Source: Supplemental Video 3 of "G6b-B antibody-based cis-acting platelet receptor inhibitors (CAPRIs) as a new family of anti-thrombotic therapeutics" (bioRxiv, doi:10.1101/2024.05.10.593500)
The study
The authors build bispecific single-chain antibody fragments that bind two receptors on human platelets at once: the co-inhibitory receptor G6B and an activating receptor, either the collagen receptor GPVI or the Fc receptor CD32A. They test what these molecules do to platelets in suspension and under flow.

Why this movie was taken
It is one of eight films, one untreated and seven with different antibody fragments. Here whole blood from a healthy human donor, anticoagulated with hirudin, was treated with 0.2 µM of the G6B-GPVI v2 fragment (its GPVI part binds within the ligand-binding site) for 15 min at 37°C. It was then perfused through a collagen-coated microfluidic channel at 1,500 per second (arterial shear) for 5 min at 37°C. Single panel, differential interference contrast, no fluorescent marker; collagen fibrils coat the surface. The printed clock runs from 00:00 to 05:00 (min:s), 31 frames, about 10 s apart. No scale bar; 'videocandy.com' is a watermark.

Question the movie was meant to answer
Do platelets adhere and accumulate on collagen under flow after this treatment, and if so where, when and how much?

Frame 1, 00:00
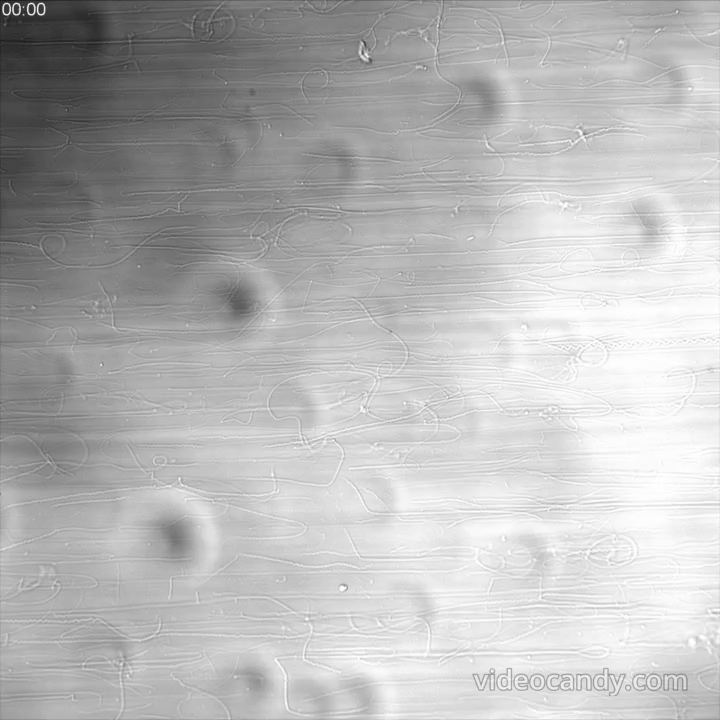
The system is a stripped-down injured artery wall: a mesh of collagen fibrils over which whole blood will run at arterial shear. Normally, plasma von Willebrand factor settles on collagen and catches fast-moving platelets through GPIb. The slowed platelets then engage collagen through GPVI, whose ITAM-bearing FcRγ chain signals via Syk and PLCγ2. That signal activates integrins α2β1 and αIIbβ3, so platelets hold firmly, spread, release ADP and thromboxane, and recruit others into aggregates. Hirudin blocks thrombin, so any build-up here should depend largely on collagen signalling and these released mediators rather than thrombin.

G6B carries one ITIM and one related switch motif (ITSM), which recruit the phosphatases Shp1 and Shp2 (PMC3501490). The fragment is designed to bring G6B next to GPVI, which could quench signalling at its source, but because its GPVI arm sits in the ligand-binding site it may also simply block collagen. This movie alone cannot separate the two.

At 00:00 the collagen is essentially bare: long fibrils, mostly running along one axis with some loops and kinks, show clean outlines with no platelet rows or aggregates along them. The few small refractile bodies could be single platelets or collagen clumps. The large blurred discs lie out of the focal plane and are not adherent platelets.

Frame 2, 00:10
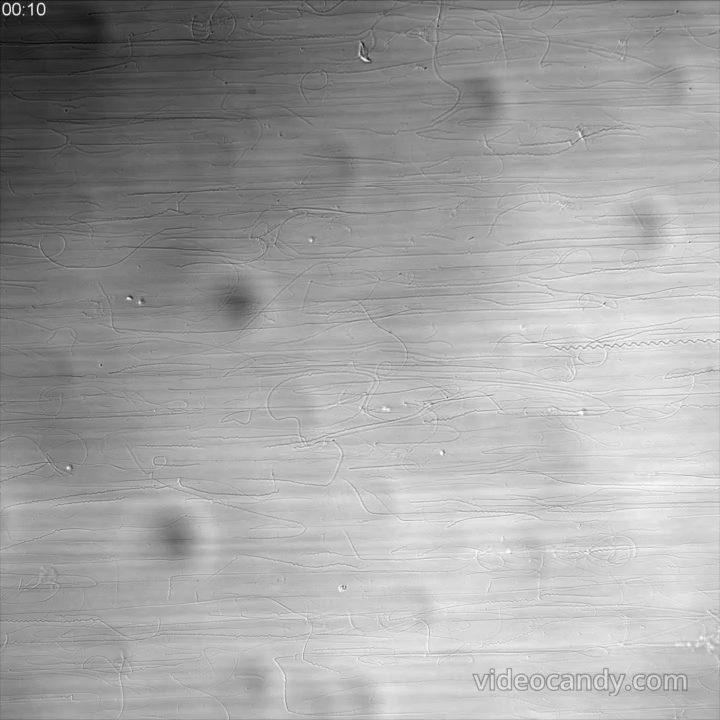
The first platelets are probably now being caught from the flowing blood. About half a dozen small, compact refractile bodies have appeared where the surface was empty at 00:00, including a close pair beside a kinked fibril and several singles scattered on or near other fibrils. Capture this fast fits GPIb gripping collagen-bound von Willebrand factor, a step that needs no GPVI signal, so the fragment would not be expected to prevent it. Resting α2β1 may also help.

The bodies are rounded and mostly solitary, with no visible spreading and no clusters building on them, so nothing yet shows GPVI-driven activation or recruitment. Ten seconds is too early to credit the fragment for that, and only later frames can show whether these cells hold, roll or detach. The collagen mesh itself is unchanged: the fibrils' switch from light to dark outlines is a focus or optical shift, not a platelet coating.

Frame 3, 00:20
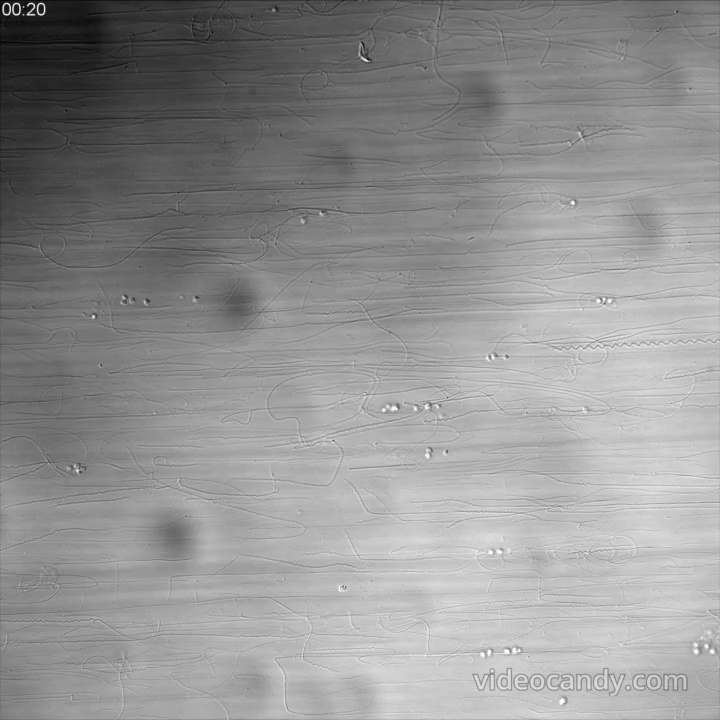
Platelet capture is accelerating and becoming local: roughly three dozen refractile bodies now sit on the collagen, up from about half a dozen countable platelets at 00:10. Most lie in short rows of two to six along the main fibril axis. Several groups formed where one or two platelets were already held, such as beside the kinked fibril, while a triplet and a short row occupy fibrils that held none. This probably reflects patches rich in von Willebrand factor and bound platelets that slow or tether others passing close by.

Not every bond lasts. The single platelet inside a fibril loop at 00:10 has gone, as expected of reversible GPIb tethering, though weak collagen binding could also fail.

The fragment clearly has not abolished adhesion. The cells still look rounded and individually distinct, so grouping alone does not show GPVI signalling or αIIbβ3-linked aggregation. Most collagen remains bare.

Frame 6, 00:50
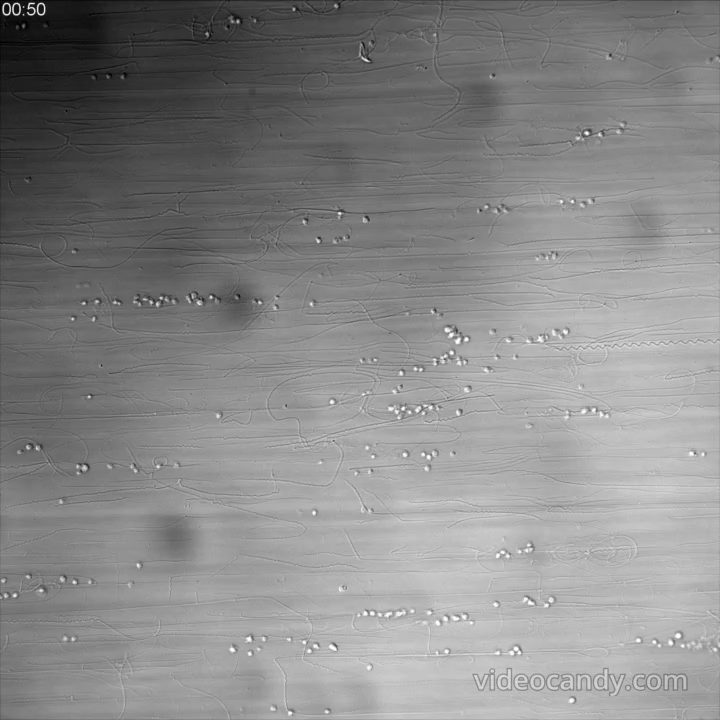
Platelet recruitment is outpacing loss: by 00:50 roughly 200 platelets sit on the collagen, about five times the 00:20 number. Most extend existing footholds. The row left of the field's centre has grown from about five cells to some twenty, and the trio near the corrugated fibril now lies within a broad scatter of short chains. New rows have also started on bare fibrils. This favours local recruitment, probably through von Willebrand factor and already bound platelets.

Occupied sites persist, but some cells exchange. One platelet beside the paired collagen loops appeared by 00:30, remained at 00:40 and is now gone from that spot, while its neighbouring group rearranged. Such mixed stability suggests GPIb tethering with variable integrin hold, perhaps supported by residual GPVI signalling.

The platelets remain mostly rounded and separate, with only small contacting groups, no obvious spreading and no tall aggregates. At the same clock time the untreated film holds roughly eight times as many platelets, already packed into dense islands. That fits dampened GPVI activation, although it is one film each and blood may not reach both fields at the same moment.

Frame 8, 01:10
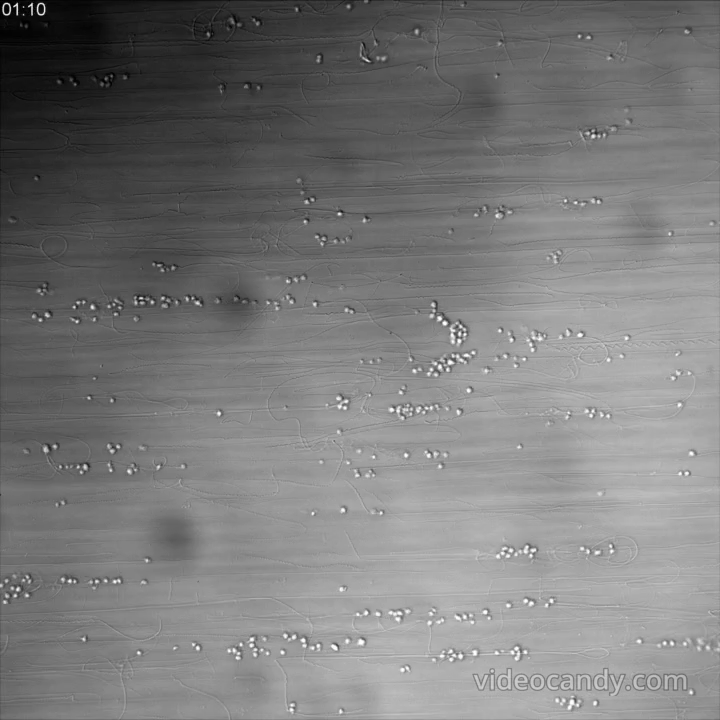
Platelets keep accumulating, now at roughly 380, and the first compact platelet clusters are forming. In the field's centre, a loose group of about six has become a rounded knot of roughly a dozen touching cells, with a short chain trailing from it and another crowded patch beside it. This suggests that platelets are bonding to each other as well as to collagen, either through von Willebrand factor bridges between GPIb molecules or through some activated αIIbβ3. The first route needs no GPVI signal, so clustering alone does not show whether any GPVI signalling remains.

New footholds continue to appear, including a short row inside the paired collagen loops and a cluster on a previously bare stretch. Retention remains mixed: one platelet held beside those loops at 01:00 is gone by 01:10, while an isolated cell left of centre has stayed put throughout.

Individual cells remain distinct even in the knot, spreading is not evident, and most fibrils are still bare, so growth is mainly lateral rather than into large thrombi.

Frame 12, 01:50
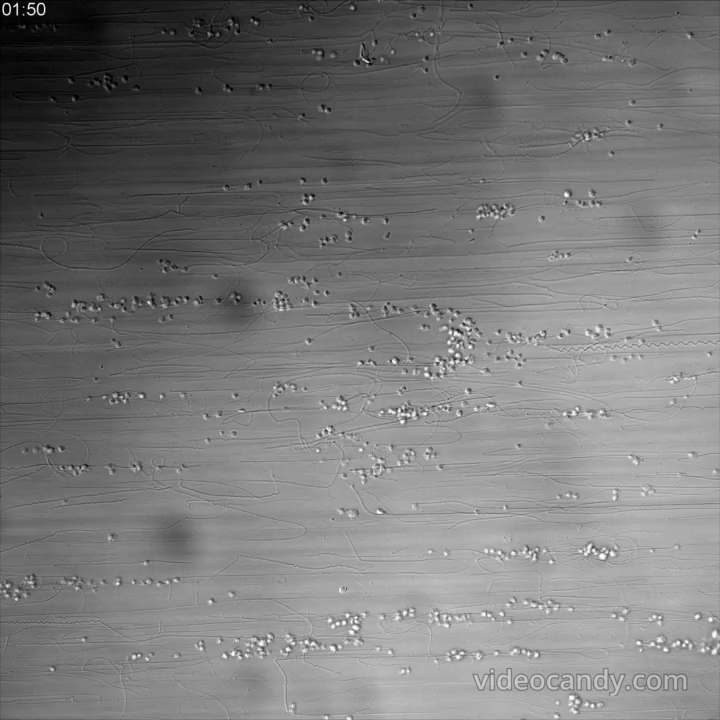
Platelets keep being recruited at a fairly steady pace, about five to six per second since 01:10, with the population now roughly 600, and growing footholds are beginning to merge. In the centre, the rounded knot has lost its separate outline: it and the crowded patch beside it now form one curved band of several dozen cells. Beside the paired loops, about five spaced platelets have filled in to a tight cluster of a dozen or more, mostly between 01:20 and 01:40. This strengthens the case for platelet-to-platelet bonding, probably through von Willebrand factor bridges or some active αIIbβ3, with released ADP possibly helping.

Turnover continues: a bright platelet caught above the loops at 01:20 is gone by 01:30, while its smaller neighbour stays. The reshaped knot likewise suggests loose, adjustable contacts.

Cells remain individually resolvable with no clear spreading, and the darker outlines reflect focus, not activation. Wide stretches of collagen are still empty, so the fragment has not stopped accumulation, but no large, dense thrombi have formed.

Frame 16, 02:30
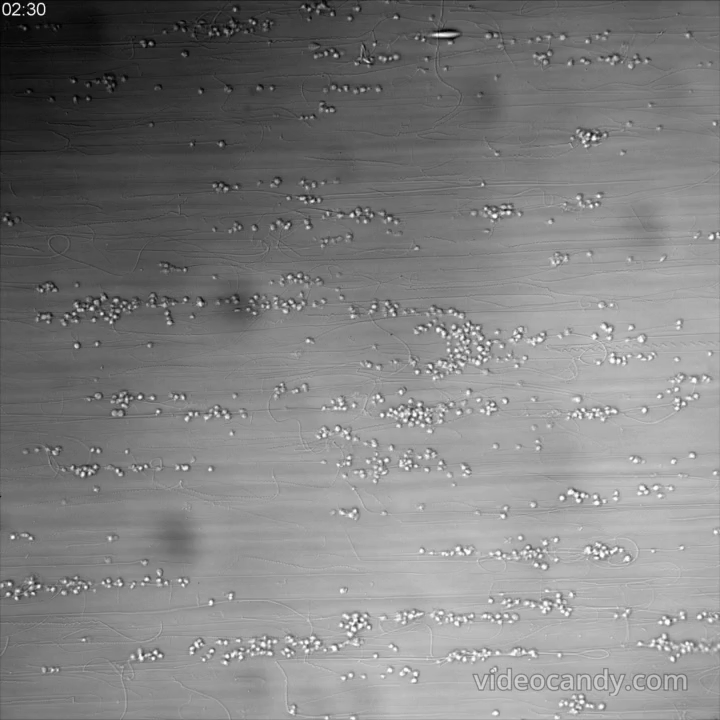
Platelet recruitment continues at about six cells per second, and the population is now roughly 850, with more cells packing into existing deposits. Below the central band, a row on one fibril has thickened into an oval cluster of some thirty cells, mostly by 02:20. Elsewhere, a hooked chain has closed into a rounded knot. Both suggest that platelets now bind one another across fibrils, probably through von Willebrand factor bridges or some active αIIbβ3. Short rows also lengthen, and about seven platelets now line a previously bare stretch.

Holding strength still varies. A bright little group caught beside the oval cluster at 02:00 has largely gone by 02:10, and a compact cluster above the central band has thinned along the fibril axis since 01:50. Such loosening fits weak or reversible bonds, and so dampened rather than absent activation, but this remains a guess. The round body that has sat alone in the lower half since 00:00 has not moved, but it was there before any platelets arrived and is probably not a captured cell, so it says nothing about bond strength. Platelets stay rounded and distinct, and much collagen is still empty.

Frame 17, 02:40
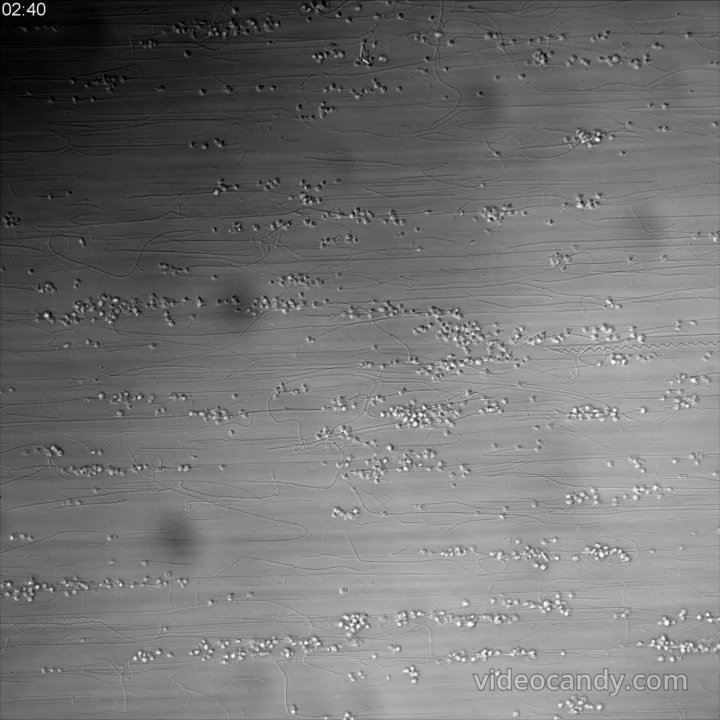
The large platelet deposits are still being remodelled by flow while capture carries on, with the population now near 900. The central curved band has opened up: its densely packed downstream side has come apart, leaving a compact upper group, a lower row along a fibril and a looser strand between them, slightly displaced along the fibril axis. Whole groups of cells moving apart this quickly suggests that platelet-to-platelet bonds there are weak or reversible, probably von Willebrand factor bridges or sparse active αIIbβ3. This supports the idea of dampened activation but does not prove it, because young aggregates can also loosen without any treatment.

Elsewhere, contacts hold better. The oval cluster below the band and the cluster in the loop keep their places. New cells also keep landing, both on existing rows and on sparse collagen, so the opening of the band is a local rearrangement rather than a general loss of platelets. The cells' darker edges come from a focus shift, not from spreading.

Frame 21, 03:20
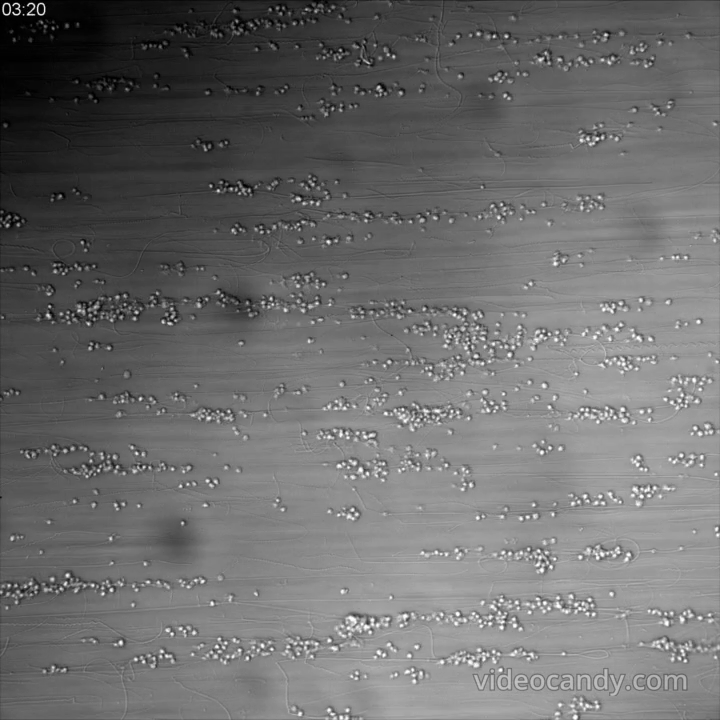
Platelet accumulation is at its fastest so far: the population has grown from near 900 at 02:40 to roughly 1,270, about nine cells per second against five to six earlier, and deposits along the same fibrils are joining up. A rate that rises as the deposits grow suggests that held platelets and their von Willebrand factor help catch passing ones. The central band that had come apart at 02:40 regained a bridge of cells by 02:50-03:00 and is now a branched network linking its upper group, lower row and side strand. The earlier opening was therefore remodelling rather than the start of lasting breakup. Above it, separate clusters are now connected by a nearly continuous line of platelets.

New footholds still form, but some shift quickly: a compact group caught on sparse collagen at 03:10 is strung into a short row by 03:20, consistent with weak contacts being pulled along the fibril axis. The rounded knot in the lower half has lengthened, and its bright, crowded cells hint at some stacking, though focus has also shifted. That would require platelet-to-platelet bonds, through von Willebrand factor bridges or some active αIIbβ3. Most cells remain rounded, and much collagen is still empty.

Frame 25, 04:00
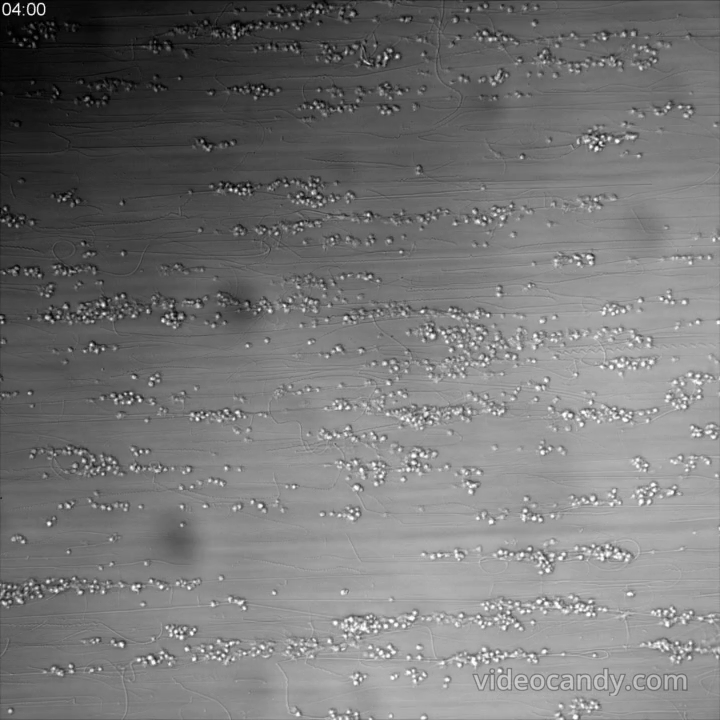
Platelet accumulation is slowing. The population is now roughly 1,400, but net growth has fallen from about nine to about three cells per second because fewer cells find new places while losses continue. The cause is not visible; the most adhesive, von Willebrand factor-rich collagen may be largely occupied, and crowding also makes cells harder to count. Growth is now mainly infilling and reshaping. The isolated cluster above the central network thickens and gains a tail, while a small group below it lengthens in steps: new rounded cells land beside it by 03:40 and join it by 03:50.

Older cells in that group, and in patches of nearby deposits, now look flatter and grainier beside sharply refractile newcomers. This is the first hint of spreading, so residual collagen signalling through GPVI or α2β1 probably persists in some platelets. Slight depth differences could also contribute.

Bonds remain uneven. A little group caught on bare collagen at 03:30 is reduced to about a pair by 03:40, which then holds. A compact cluster below the central network thins as its neighbour fills in. This mix of retention and loss fits partial rather than complete damping of activation, and deposits still spread mostly along fibrils.

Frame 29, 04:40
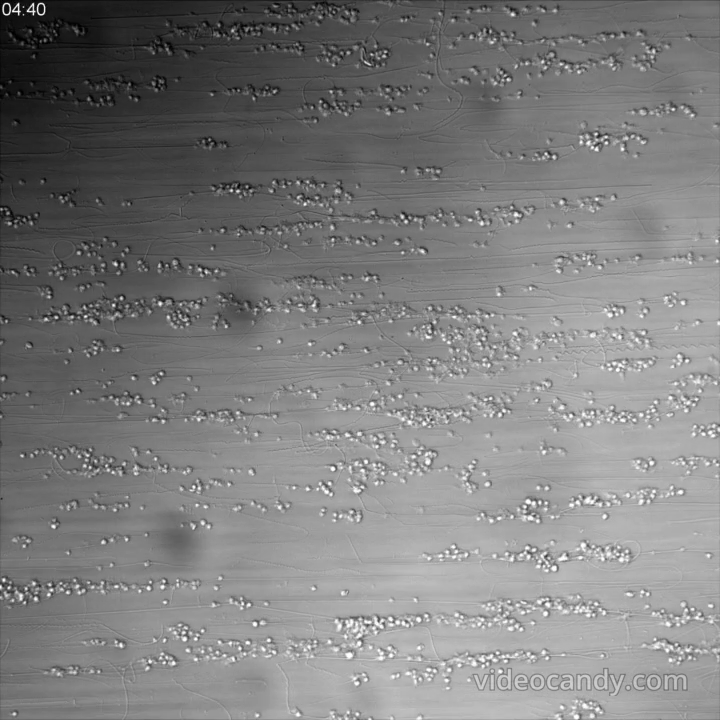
Platelet accumulation is nearing a plateau: the population is about 1,450-1,500, and net growth has dropped to about two cells per second or less. Capture has not stopped. A lone platelet below the isolated upper cluster gains neighbours by 04:10 and becomes a row of about eight by 04:30. Near the open loop at the left, sparse cells fill in to a scattered group of a dozen or more. Elsewhere losses offset much of the gain.

Activation now looks more convincing but uneven. In the central network, many older platelets are flatter and grainier, and a few isolated cells look spiky, as if extending filopodia. Just beside the network, two round cells touch by 04:10 and form one broad, low patch by 04:20 that then stays. Round newcomers in the same focal plane argue against a pure focus effect. Residual GPVI or α2β1 signalling, helped by released ADP, probably drives this.

Contacts remain adjustable. The isolated upper cluster packs densely by 04:20, then its downstream part loosens, and a bright compact knot in the lower right at 04:10 has opened into a flatter patch by 04:20. Conversely, a loose group to the right of the central network gathers into a small rosette, too recently to say whether its bonds have firmed. No large, dense thrombus has formed.

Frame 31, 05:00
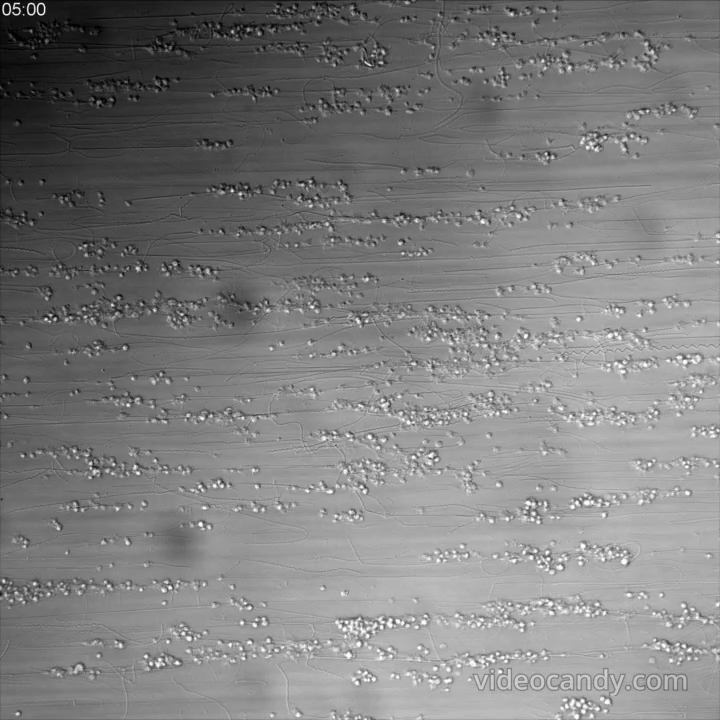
Platelet capture continues to the end of the run, but over these 20 s landings and losses nearly balance, so the total holds at about 1,450-1,500 and reshaping dominates. Cells still find places: two or three platelets on a sparse fibril above the central network become a row of about six. The plateau therefore reflects turnover rather than a surface that can no longer catch platelets.

Contacts still yield: a small isolated cluster in the upper left thins into a short row, and the rosette right of the central network is drawn out along its fibril, so its gathering was transient.

In the deposit below the central network, many rounded cells now look flatter and grainier while bright ones remain beside them. This supports patchy spreading, although sharper fibrils show that focus has moved toward the surface.

Overall, treated platelets adhere within seconds and accumulate in low deposits along fibrils, covering about a fifth of the field without large, dense thrombi. In the untreated film at the same time, tall, dense thrombi fill most of the field. The fragment has therefore probably removed most of the build-up rather than the first adhesion. Weak platelet-to-platelet bonds with some residual collagen signalling remain a plausible reading.

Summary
Platelets in arterial flow are normally caught by von Willebrand factor on collagen through GPIb. GPVI signalling then activates integrins, letting the cells hold firmly, spread and recruit others. Here the fragment should dampen or block GPVI, and hirudin removes thrombin's contribution.

The collagen is bare at 00:00. The first platelets hold by 00:10, and short rows form by 00:20. Occupied sites then recruit more cells, to roughly 200 by 00:50, 850 by 02:30 and 1,270 by 03:20, with the fastest sustained gain after 02:40. Net growth then slows and almost stops at about 1,450-1,500 after 04:30, while cells still land and leave. Compact clusters appear around 01:10 but stay adjustable: the central deposit opens at 02:40, then re-forms as a branched network by 03:20. From about 04:00, some older platelets look flatter and grainier, suggesting patchy spreading. Initial adhesion therefore survives, but deposits stay low and platelet-to-platelet bonds look weak or reversible, probably with some residual activation. In other work on collagen under flow, blocking Syk left platelet adhesion unchanged but strongly reduced aggregates and layering (PMC6600290).

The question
Yes: treated platelets adhere and accumulate on collagen, but far less than without treatment. Adhesion starts by 00:10, accelerates by 00:20-00:50 and nearly plateaus after 04:00, mainly as rows and clusters along fibrils that grow from early footholds (compare 00:50, 03:20 and 05:00).

How much: at 05:00 low deposits cover about a fifth of the field. In the untreated film there are roughly eight times as many platelets by 00:50, and tall thrombi fill most of the field by 05:00. Counts are approximate, crowded cells are underestimated, and blood may not reach each field at the same clock time.

The movie cannot show whether G6B engagement rather than simple GPVI blockade was responsible. The film with the G6B-only fragment forms large thrombi. The glenzocimab fragment, a GPVI blocker, gives a similar covered area but thicker, denser deposits. That hints that G6B adds to blockade, but it rests on one film each; repeats and signalling readouts are needed.

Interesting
1. Platelets occupy some fibrils and skip others. Several loops, and the thick fibril crossing the upper centre, stay largely bare to 05:00 while neighbouring deposits lengthen. Uneven von Willebrand factor, fibril orientation to flow, or recruitment downstream of bound platelets could explain this. I am confident of the pattern, not the cause. Test: label von Willebrand factor, block its A1 domain, and rotate the fibrils relative to flow.

2. Clusters open and re-form (02:30-03:20). This could mean reversible GPIb bridges or sparse active αIIbβ3. The remodelling is clear; a link to the fragment is a guess, though dense clusters in part of the untreated film grew compactly from 00:40 to 01:10. Test: track cells in untreated and treated blood, with PAC-1 labelling and αIIbβ3 or P2Y12 blockade.

3. Older platelets flatten late and unevenly (04:00-05:00), as accumulation levels off. Inhibition may be incomplete or bypassed by α2β1 and ADP. Confidence is moderate, because focus shifted. Test: image calcium and P-selectin at fixed focus, vary the dose, block α2β1 or P2Y12, and compare a GPVI-only fragment.

